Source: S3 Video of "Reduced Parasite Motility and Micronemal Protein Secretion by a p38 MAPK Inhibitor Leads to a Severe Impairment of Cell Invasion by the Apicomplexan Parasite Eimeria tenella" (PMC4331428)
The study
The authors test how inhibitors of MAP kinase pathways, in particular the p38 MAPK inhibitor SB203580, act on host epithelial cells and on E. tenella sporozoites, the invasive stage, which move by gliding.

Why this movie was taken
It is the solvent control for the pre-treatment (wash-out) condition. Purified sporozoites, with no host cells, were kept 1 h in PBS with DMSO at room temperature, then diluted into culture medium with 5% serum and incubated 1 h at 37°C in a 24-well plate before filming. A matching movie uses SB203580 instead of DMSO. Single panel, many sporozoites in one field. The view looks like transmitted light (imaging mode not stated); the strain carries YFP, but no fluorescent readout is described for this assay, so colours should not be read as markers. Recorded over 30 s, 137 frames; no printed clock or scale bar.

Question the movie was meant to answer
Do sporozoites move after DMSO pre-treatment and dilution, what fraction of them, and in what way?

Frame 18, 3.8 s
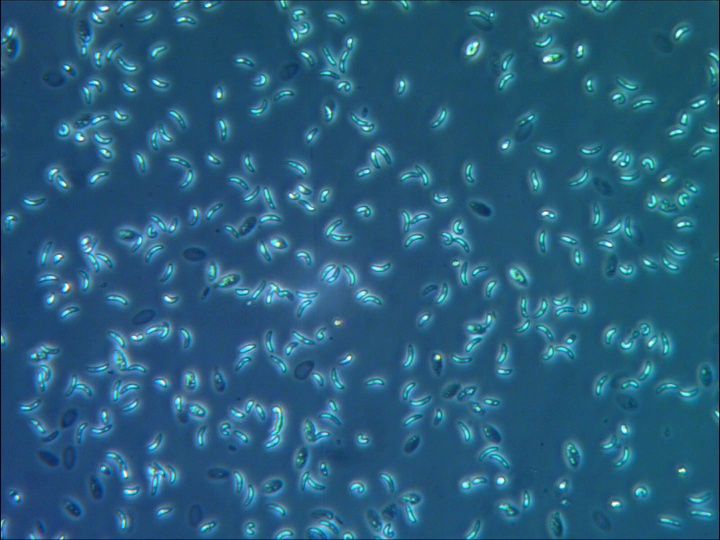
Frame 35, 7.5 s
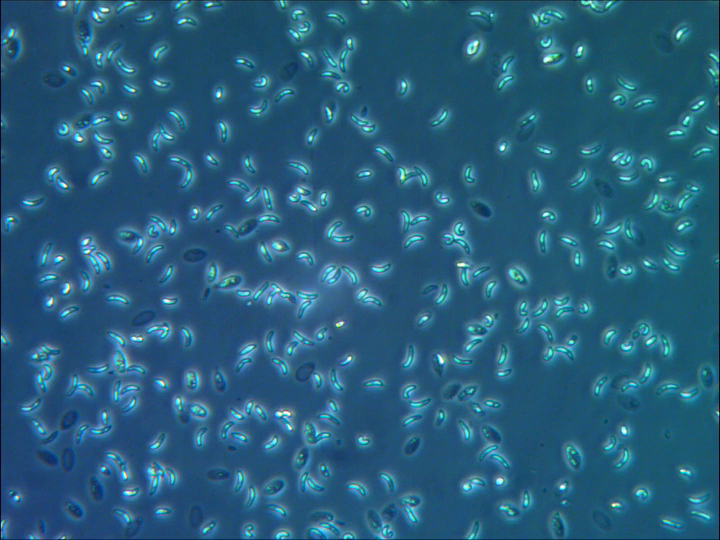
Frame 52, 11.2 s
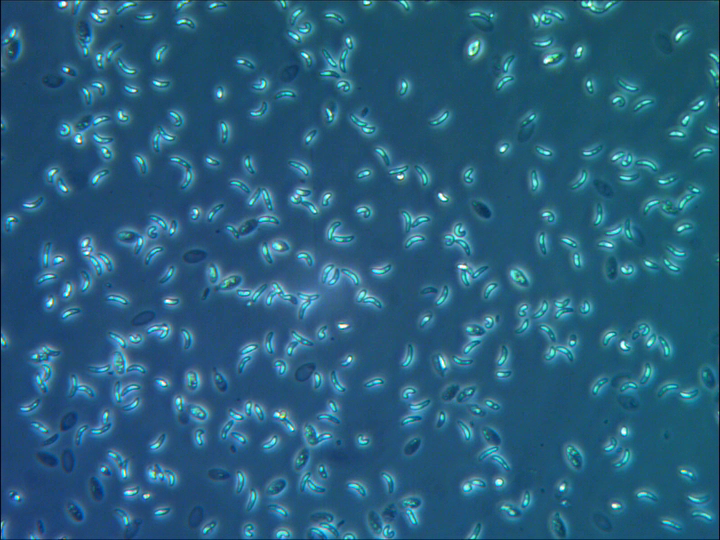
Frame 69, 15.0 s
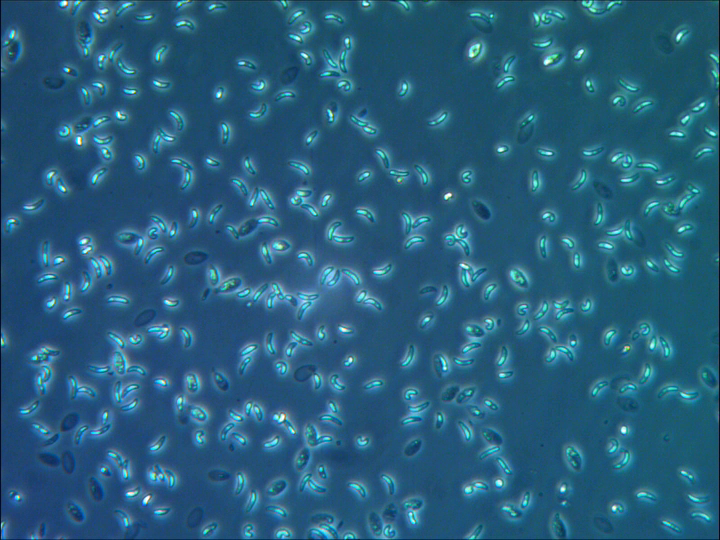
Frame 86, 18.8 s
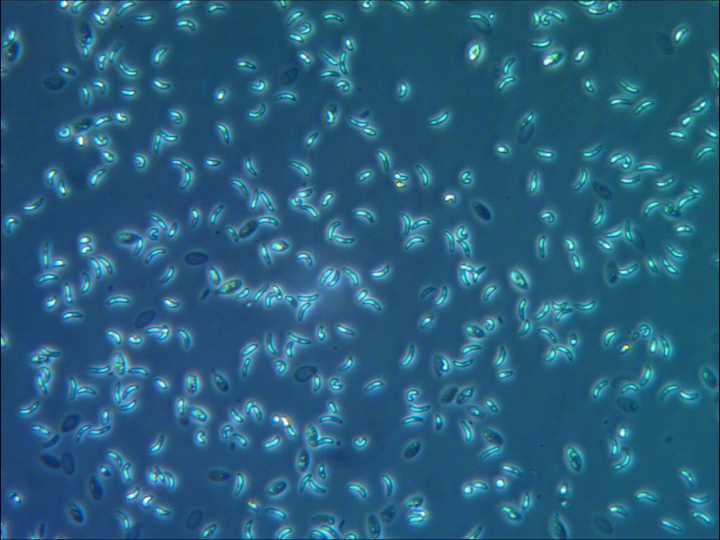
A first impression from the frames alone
Snap-opening is followed by a glide or by tipping up in several cells, suggesting an ordered motor sequence. Seen: two gliders uncurled shortly before travelling. The cell near the empty shell goes from crescent to hook, opens by about 8 s, then becomes compact and bright by 11 s. The cell beside the granular oval opens near 21 s, is short and bright by about 25.6 s and is a tiny bright point by 30 s. Inference: curl, release and then tilt or glide may be phases of one programme, with flexing as a preparatory step and substrate contact after release deciding between travel and standing up. It is not obligatory: one central cell that opens near 13.5 s and another that opens near 23.5 s then simply stay extended.

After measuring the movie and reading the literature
Some curled parasites spring open, then move
In this film curled Eimeria sporozoites spring open within about half a second, and 6 of the 26 that could be followed for five seconds then glided or tipped upright, while the other 20 did not and about ten others glided or tipped without any curl being seen first.

Many sporozoites in this solvent control are still, but some curl into a hook and later spring open. After removing a slow drift, I looked at the whole field in tiles and at each opening in strips. The described cells are real. The first glider uncurls and leaves at once. The cell beside the empty shell opens at about 8 s, begins to shorten about 2.5 s later and becomes compact and bright. The cell beside the granular oval opens at 21 s and looks end-on by the close. The two stay-open exceptions are also correct.

I found 29 clear openings and one partial, most complete within half a second. Of 26 followed for 5 s, six went on to glide or tip (23%, interval 9-44%); four of 24 if two uncertain cells are dropped. Twenty did not. About ten glides or tip-ups began with no hook in view, four of them in the first seconds, where history is missing. Opening is therefore not sufficient, and a visible hook is not required.

Is it more than coincidence? The rate of new movement after opening is tens of times that of other cells, but most other cells are inactive. Within the seven cells that opened and then moved, movement came sooner than chance would place it (p=0.0013). Shuffling opening times agrees (6 against 1.1 expected), though that shuffle favours the claim. Four of the six move within a second, where uncurling may be the start of the movement itself. Without them the evidence is mixed and rests on two or three cells (p=0.29, 0.038 and about 0.01 by three tests). An automatic test was weak (4 of 25 after, 0-1 of 21 before; permutation p 0.037-0.21). Scoring was not blinded.

The other DMSO movie has two open-then-move cells, the inhibitor movie two (one not a clean snap), and the wash-out movie none that are clear. Rates are not comparable.

The paper reports only motile counts and trails. In relatives, waving on a first adhesion before a second that permits gliding is proposed for Plasmodium, and switching between gliding and twirling is shown for Toxoplasma. By inference, the likeliest reading is a similar behaviour in Eimeria: flexing cells, some of which begin to glide or stand up as the curl releases. A dedicated curl-release-move programme, and any role of substrate contact, is untested. Longer films with blinded scoring and contact imaging would decide it.

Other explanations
- Heterogeneous activity only (active cells do everything, in no order), about 20%. For: most cells never change, the rate contrast is inflated by this, and the automatic permutation is not significant at two of three thresholds. Against: early timing inside the same cells, p=0.0013, on seven hand-scored cells.
- True ordered curl, release, travel/tilt programme with flexing as preparation, about 10%. For: two delayed tip-ups (443,197 at 12 frames; 485,318 at about 18) and a similar one in S2 (94,258, about 21 frames). Against: moves with no preceding hook, 20 of 26 silent openings, and only mixed evidence once immediate moves are removed.
- Passive release or disturbance by neighbours, flow or focus drift, about 5%. For: several cases touch other cells or shells. Against: the isolated cell (443,197), asynchronous events, smooth small drift, and neighbours unaffected.
- Compression artefact: excluded for these events. Periodic keyframe pulses are about 1 grey level, while openings change whole outlines and persist for seconds.

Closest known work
Nearest: PMC8557484 (opened by passages). Plasmodium sporozoites are classed as gliding, patch gliding or waving; it proposes that front adhesion enables waving, followed by a second adhesion at the rear, a prerequisite for gliding. Same: a non-travelling attached movement before a glide. Left as new here: the genus, and the curl-and-snap posture with its timing.
- PMC11631758 (opened by passages): Toxoplasma helical, circular, twirling and patch gliding; starting mode depends on the side in contact; one cell can switch modes, including helical gliding then twirling. Differs: no curl release found in the passages read.
- PMC3323635 (opened by passages): Babesia merozoite gliding; contrasts with Toxoplasma modes; no curling found.
- PMC4286792 (opened by passages): Plasmodium ookinetes, helical motion from an approximately fixed chiral shape; differs from a flexing cell.
- From memory only, not found by search: spring-like force before helical migration of Toxoplasma. A lead, not a test. Older Eimeria motility descriptions may exist outside the open literature searched.

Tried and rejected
- Threshold segmentation merged neighbours and halos, so postures were scored by eye from registered tiles and strips.
- The automatic motion-energy test picks up neighbours within 16 px, missed the slow tip-up at (485,318) and omitted (623,343); low-powered and mostly not significant.
- Comparing opening rates between treatments was dropped: partial screening and different contrast.
- A possible S4 case (55,318) was checked and left out: crowded, and the cell cannot be followed.
- Reading brightness as YFP was rejected; no fluorescent readout is described.

